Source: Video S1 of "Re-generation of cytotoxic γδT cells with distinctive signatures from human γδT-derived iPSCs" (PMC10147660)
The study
The authors made human induced pluripotent stem cells (iPSCs) from blood γδT cells, differentiated them back towards γδT cells (called iγδTs), and tested how these cells behave when mixed with several human cancer cell lines.

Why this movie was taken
It is part of the tests on solid tumour cells. iγδTs from iPSC line 62B3 (effectors) were co-cultured with Huh-7 human hepatocellular carcinoma cells (targets) at an effector-to-target ratio of 2:1. Green is GFP, carried by the Huh-7 cells; its brightness differs from cell to cell. No label is described for the iγδTs. The grey image is transmitted light (it looks like phase contrast), with green overlaid. There is a single panel; the no-effector control is not in this file. The printed clock runs from 0 to 6 h over 73 frames, so about 5 min per frame. Scale bar (upper left) 100 µm.

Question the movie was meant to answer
How do the iγδTs and the Huh-7 cells behave when cultured together over the first 6 h, and does anything change in the Huh-7 cells?

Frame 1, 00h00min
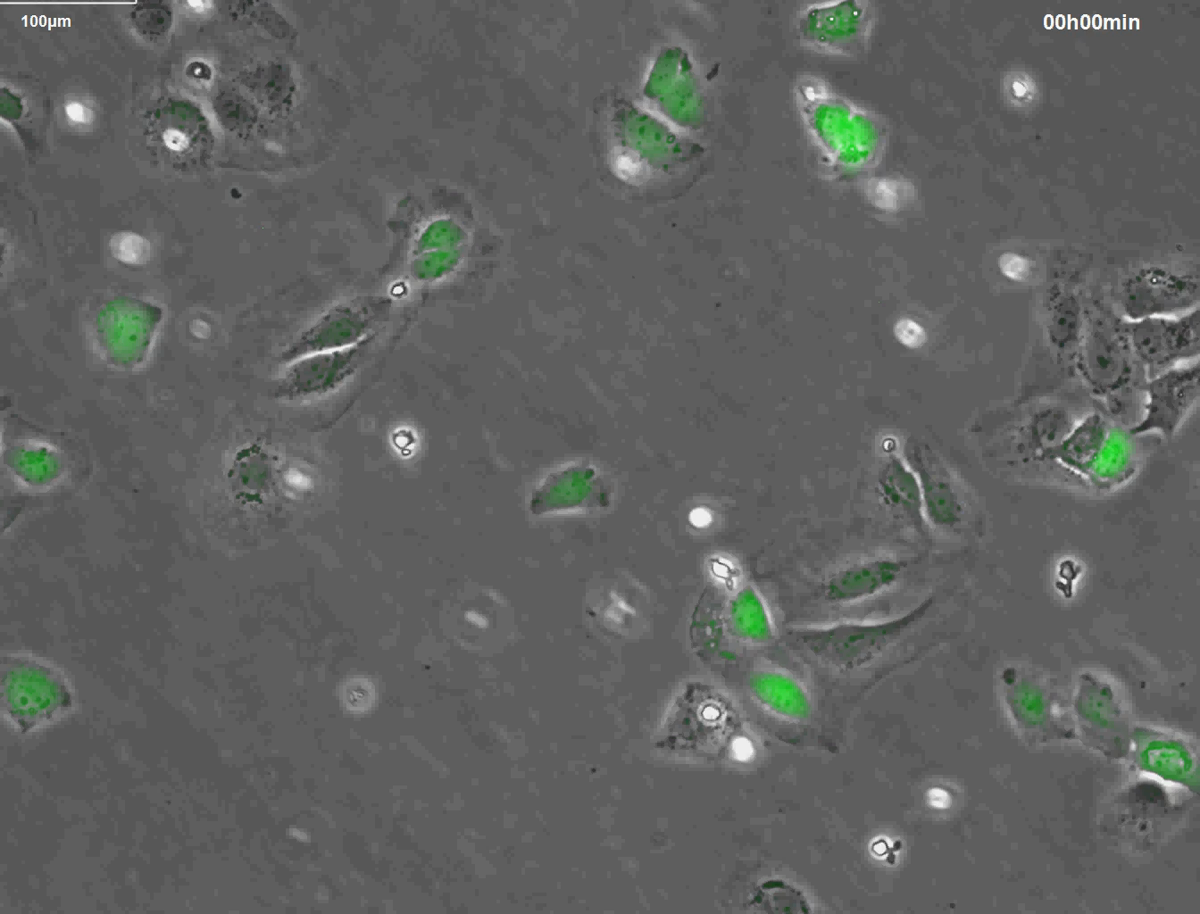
Two human cell populations share this dish: Huh-7 hepatocellular carcinoma cells, which adhere and spread, and iγδTs, lymphocytes that must crawl over the substrate and touch a target to test it. In other work, γδT cells recognise tumour cells without classical HLA-peptide presentation, through the γδ receptor (for Vγ9Vδ2 cells, butyrophilins reporting phosphoantigens) and NK-type receptors such as NKG2D. A stable contact can then deliver perforin and granzymes or engage death receptors. The experiment asks whether such contacts form here and whether they harm the tumour cells. GFP helps because a soluble protein should stay inside an intact cell and leak out if the membrane ruptures, while rounding, retraction or blebbing would show injury earlier.

At the start, the Huh-7 cells look healthy: they are flattened, singly or in small islands, with broad thin margins, and the GFP-positive ones hold the protein throughout the cell body. Dim cells are probably low expressers, since they are equally well spread. The small, rounded, phase-bright cells are probably iγδTs, although some shrunken or irregular ones could be dead cells. Many lie free and slightly out of focus, so probably still settling; a few already sit on or beside Huh-7 cells, but one frame cannot distinguish engagement from chance landing.

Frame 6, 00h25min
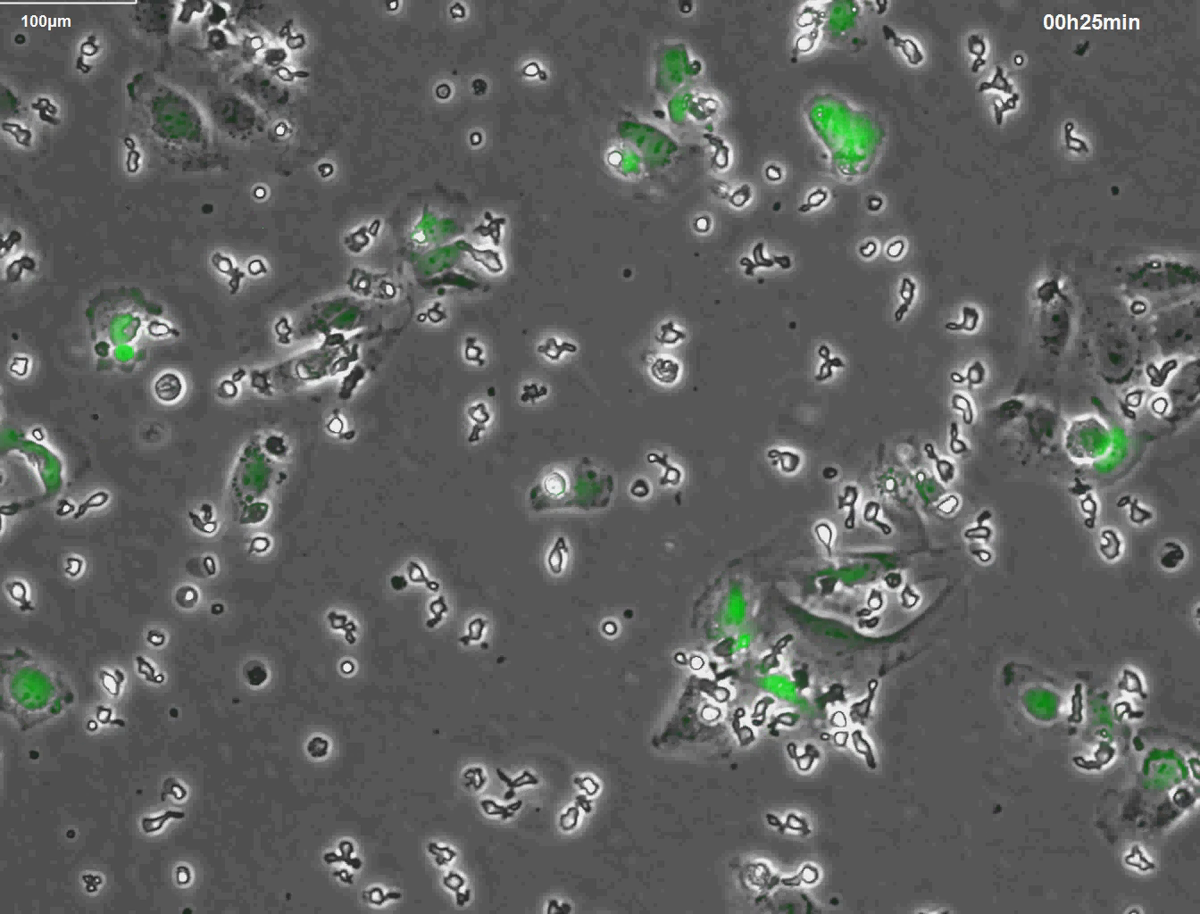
The iγδTs have landed, begun crawling and started to engage the tumour cells. Within about 10 min most had reached the substrate, confirming that the blurred cells at the start were settling. They then took on polarised, hand-mirror shapes with narrow protrusions, typical of actomyosin-driven lymphocyte migration. The small irregular cells I suggested might be dead now look more like early-landed, motile iγδTs.

From about 15 min, iγδTs gather on Huh-7 cells, most densely on the lower central island. Random crawling followed by adhesive arrest, probably through integrins such as LFA-1 binding ICAM-1, could explain this; attraction by chemokines is possible but not shown.

Some contacted Huh-7 cells already change shape: GFP-bearing bodies narrow, become lobed or concentrate into bright knobs. This could be early contraction and blebbing after a cytotoxic hit, or simply pushing by overlying iγδTs. Most targets remain attached and retain GFP, so widespread membrane rupture has not occurred.

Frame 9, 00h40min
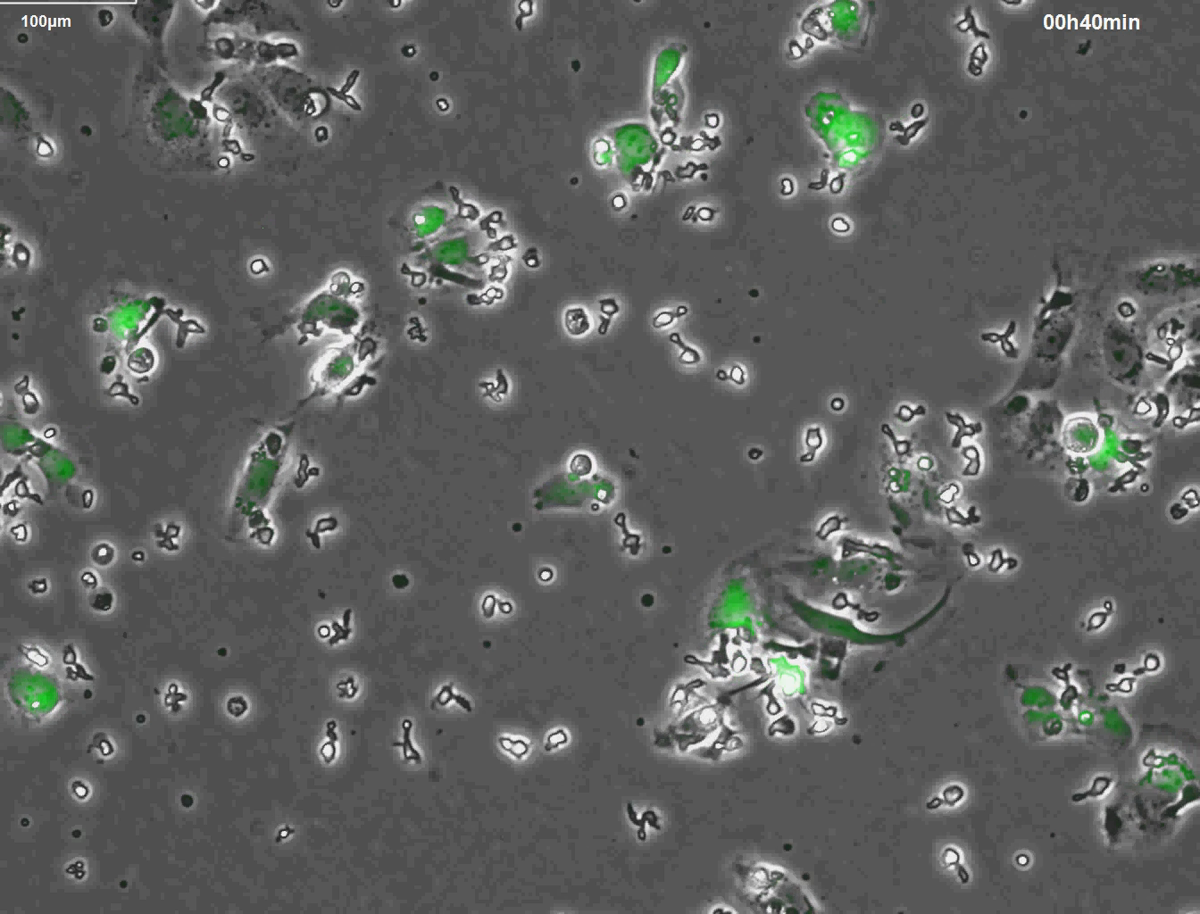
The first tumour cells are now losing their spread shape where iγδTs are most crowded, which looks more like active contraction than passive pushing. In the lower central island, the brightest Huh-7 cell goes from a flat spindle to a compact, phase-bright body with a spiky edge within about 10 min, and stays that way. Its dim neighbour draws in under a cluster of iγδTs, and a cell in the left-central group also shrinks and turns phase-bright, its margin pulled into thin strands.

Actomyosin contraction with loss of focal adhesions would produce this; perforin and granzymes, with caspase-driven ROCK activation, are a probable trigger, but no label reports them. Mitotic rounding is less likely given the jagged outlines. In contrast, a granular Huh-7 cell in the right-hand group rounds up between 25 and 30 min into a smooth sphere about 25 µm across, with dim GFP inside, and holds that shape; this one looks mitotic. The contracted bright cell keeps its GFP, so its membrane has not grossly ruptured.

The iγδTs keep gathering, now ringing the upper-central pairs too, yet several contacted cells stay spread, so contact alone does not bring immediate collapse.

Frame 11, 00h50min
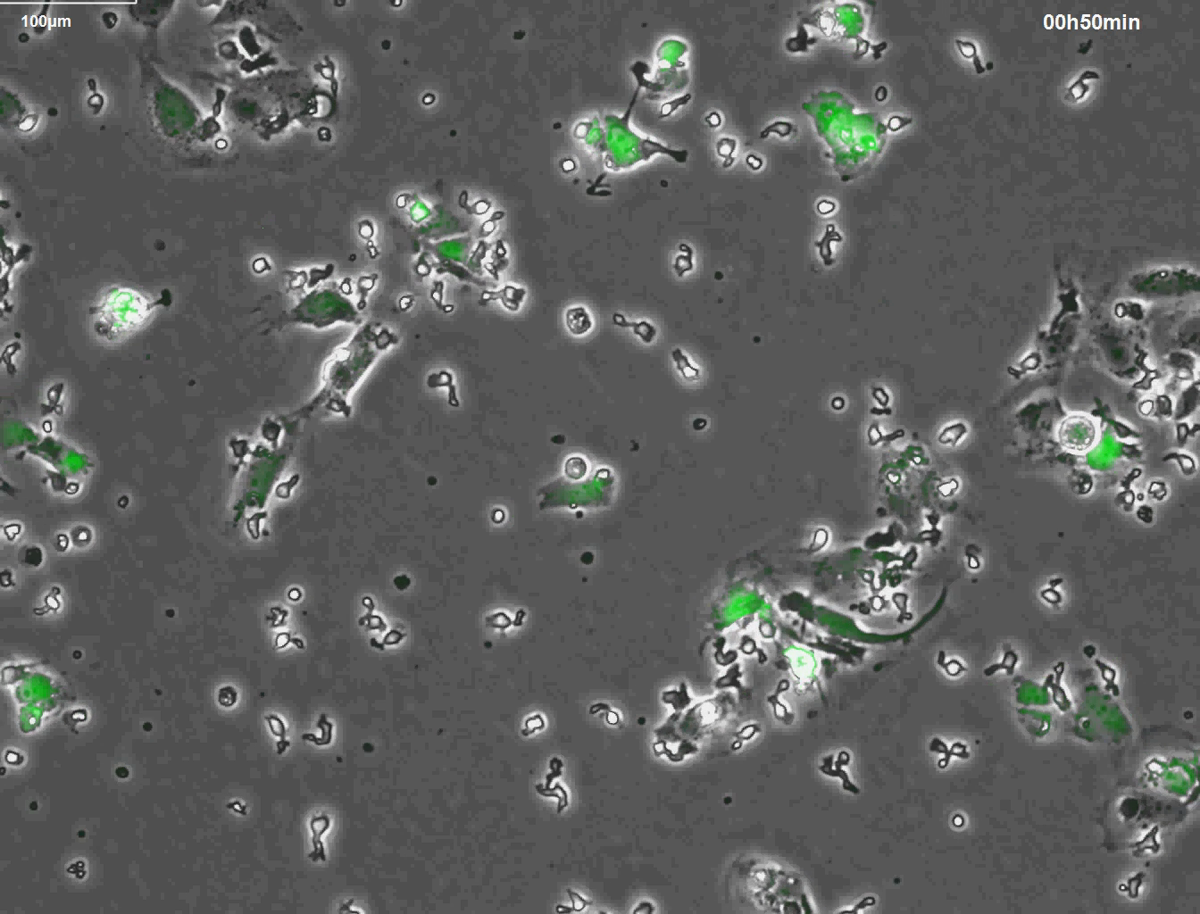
Collapse is spreading from the crowded island to more isolated tumour cells, and it can be abrupt. The lone GFP-bright Huh-7 cell on the left, with iγδTs at its edge, is drawn together by 45 min. By 50 min it is a phase-bright, knobbly ball, with one dark lymphocyte apparently still attached. Lost adhesion plus cortical contraction and blebbing would do this, so apoptosis after a lethal hit is probable. It keeps its GFP, so its membrane is not grossly open.

In the upper-central pair, one Huh-7 cell shortens into bright lobes and the other narrows, with dark strands reaching outward that could be retraction fibres or stretched iγδTs. The lower-left cell also becomes lobed.

Contraction is not always final: the left-central cell I listed as collapsing has lengthened back into a spindle, so it was either reversible retraction or sublethal injury. The lower-right pair and the curved cell stay spread despite contact, so targets still differ in how, or when, they respond.

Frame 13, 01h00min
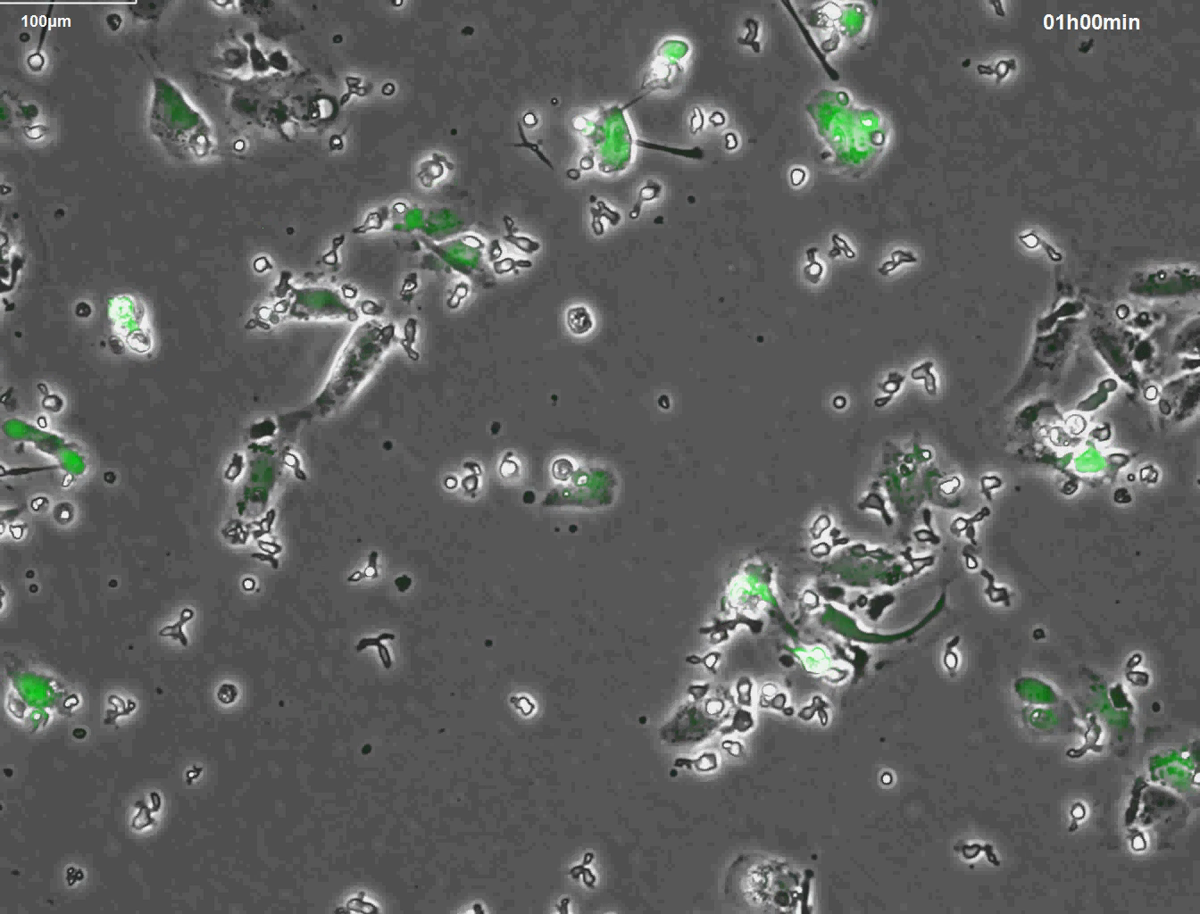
Membrane blebbing now follows contraction in several Huh-7 cells, which makes an apoptotic response more likely than simple retraction. In the lower central island, the bright cell that collapsed first has gone from a compact body to a cluster of rounded lobes. The GFP-bright cell on the island's left edge has become knobbly and phase-bright, still tethered by a tail. The lone left cell stays a knobbly, GFP-filled ball; the clear round body against it is a separate, unlabelled, vesicle-filled cell that had settled nearby and came alongside by 40 min, so it is not a bleb of the tumour cell.

In the right-hand group, the large smooth sphere gives way between 55 and 60 min to two smaller round bodies. It had stayed smooth, with GFP inside, for about 25 min, so a mitotic cell dividing is likelier than blebbing, though not proven.

The dim cell above the curved one narrows, whereas the island's dim lower cell partly flattens again, so some injury may be repaired. Similar long dark rods lie away from the topmost pair, favouring stretched iγδTs over retraction fibres. Bright GFP persists in the collapsed bodies, so gross leakage is still not evident.

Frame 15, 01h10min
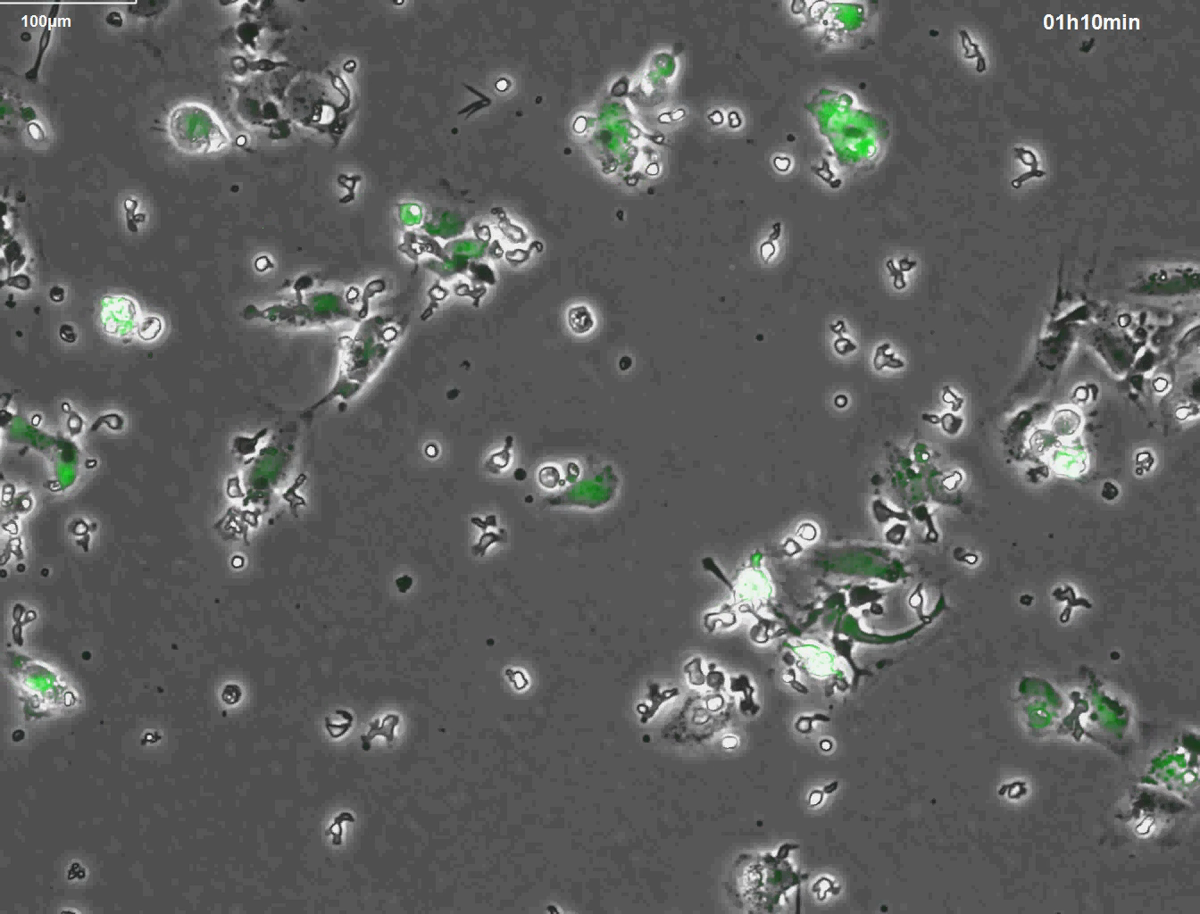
More tumour cells are losing adhesion and rounding up, each within about 5 min, and one injured cell begins to lose its GFP, the first sign that a membrane may be opening. In the topmost pair, the smaller Huh-7 cell, already shrunken, is strongly GFP-positive at 01h05min. By 01h10min its signal has fallen by nearly half. It is now a phase-grey body, so glare is not hiding the protein; leakage after a lethal hit is probable.

In the right-hand group, the bright GFP-positive cell is still angular at 1 h, then becomes phase-bright and knobbly by 01h05min and stays compact. The two clear spheres beside it are smooth and similar in size, each smaller than the single sphere before, as daughters of a division would be. The cell on the island's left edge tightens into a ball.

In the upper-left group, a spread GFP-positive Huh-7 cell narrows, then becomes a smooth sphere with a single small cell at its edge. Early lethal injury is possible, but so is mitotic rounding, since it is not blebbing.

Contraction still does not commit every cell: the larger topmost cell loses its phase-bright lobes and looks flatter under several iγδTs. The long dark rod beside it has disappeared, which fits a motile iγδT. The curved cell and lower-right pair remain spread despite contact.

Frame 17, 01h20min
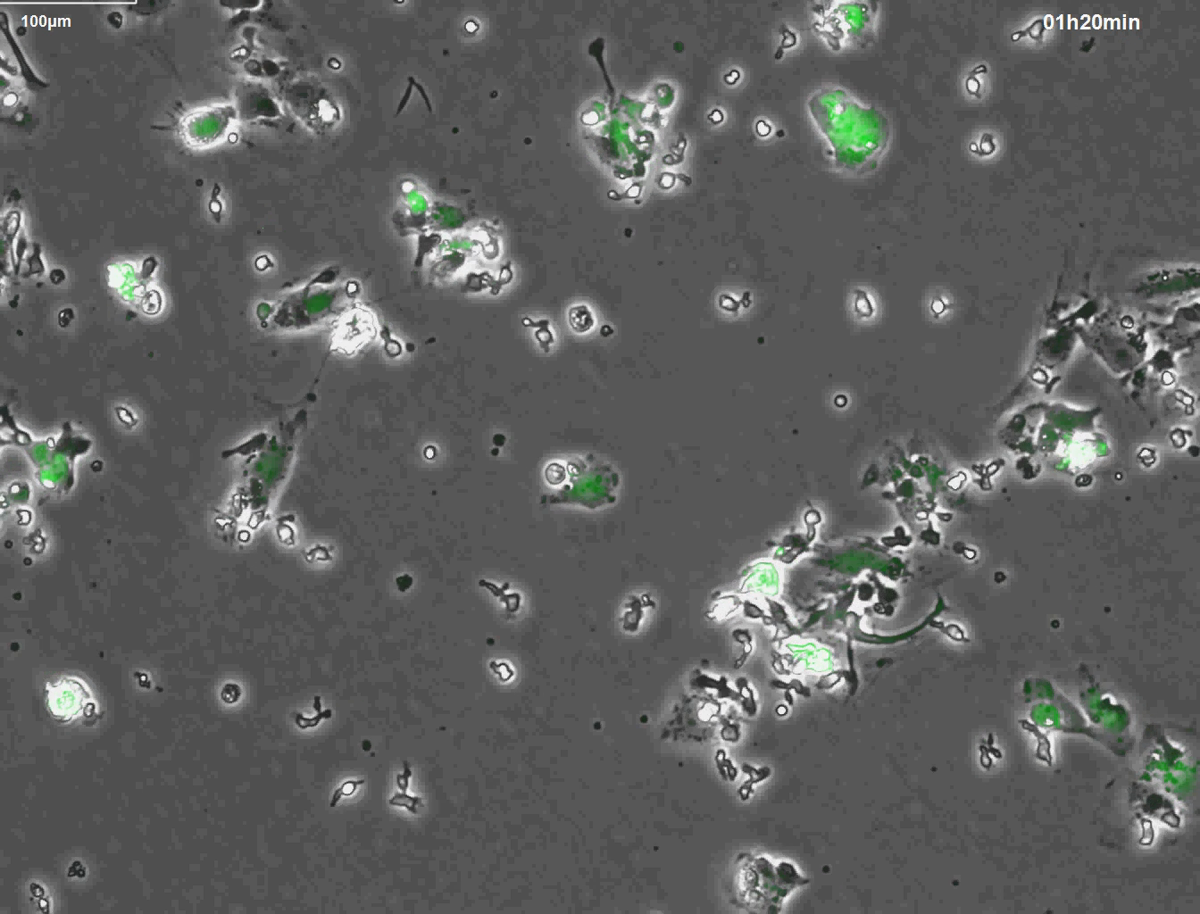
Two more tumour cells are going through the contraction sequence, and the left-central group shows its order: detachment first, then a knobbly cortex. Its dim GFP-positive spindle shortens into a smooth oval by 01h15min, still moored by a tether, then becomes a crumpled, phase-bright ball by 01h20min. This fits focal adhesions failing under actomyosin tension, followed by blebbing; a lethal hit from the iγδTs is probable. Its GFP is almost invisible now, but it was dim and phase glare could mask it, so leakage is unproven. The lower-left cell likewise pulls into an angular mass, then a ball that keeps its GFP, with a small cell at its edge. The smaller topmost cell keeps fading to a grey ghost with only a thin GFP-positive crescent, so its loss of protein is real.

Other responses differ. The upper-left sphere lengthens into an oval with fine fibres but neither divides nor blebs. In the right-hand group, the paired clear spheres give way to a flat, dim GFP-positive area, as expected if two daughters re-spread after division and not if the spheres were terminal blebs. The bright upper-right cell, now with no obvious iγδT at its margin, stays spread, as do the curved cell and lower-right pair.

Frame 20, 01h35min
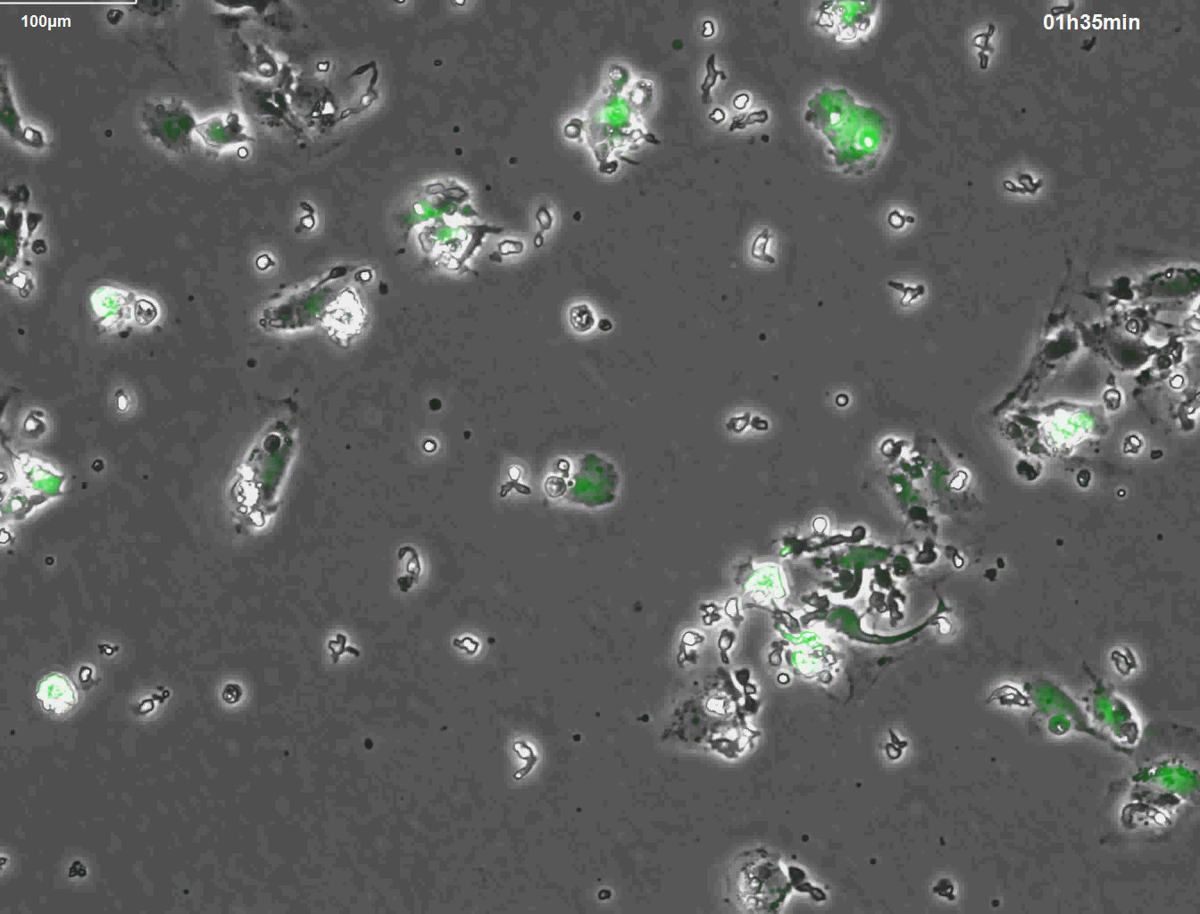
One tumour cell clearly divides while others near iγδTs keep contracting, so proliferation and injury run side by side. The upper-left Huh-7 cell, which had rounded up and lengthened, is still one oval at 01h25min; by 01h30min it is two GFP-positive bodies joined at a narrow waist, and by 01h35min the left one is flattening. This fits cytokinesis followed by daughter-cell re-spreading, so I withdraw early lethal injury as a likely reading of its smooth rounding. The same sequence of smooth rounding, splitting in two and flattening had probably run about half an hour earlier in the right-hand group.

At the left edge, a GFP-bright cell under iγδTs goes the other way, pulling in from an angular shape to a compact, phase-bright mass between 01h25min and 01h35min. The spindle below the left-central pair shortens as its long upper process withdraws, with bright lobes at its lower end that could be blebs or iγδTs. The larger topmost cell also gathers into a lobed mass. Most earlier collapsed balls do not re-spread, which favours terminal injury, and the brighter ones still retain GFP; the smaller topmost cell, by contrast, now shows almost none. The upper-right cell and lower-right pair remain spread.

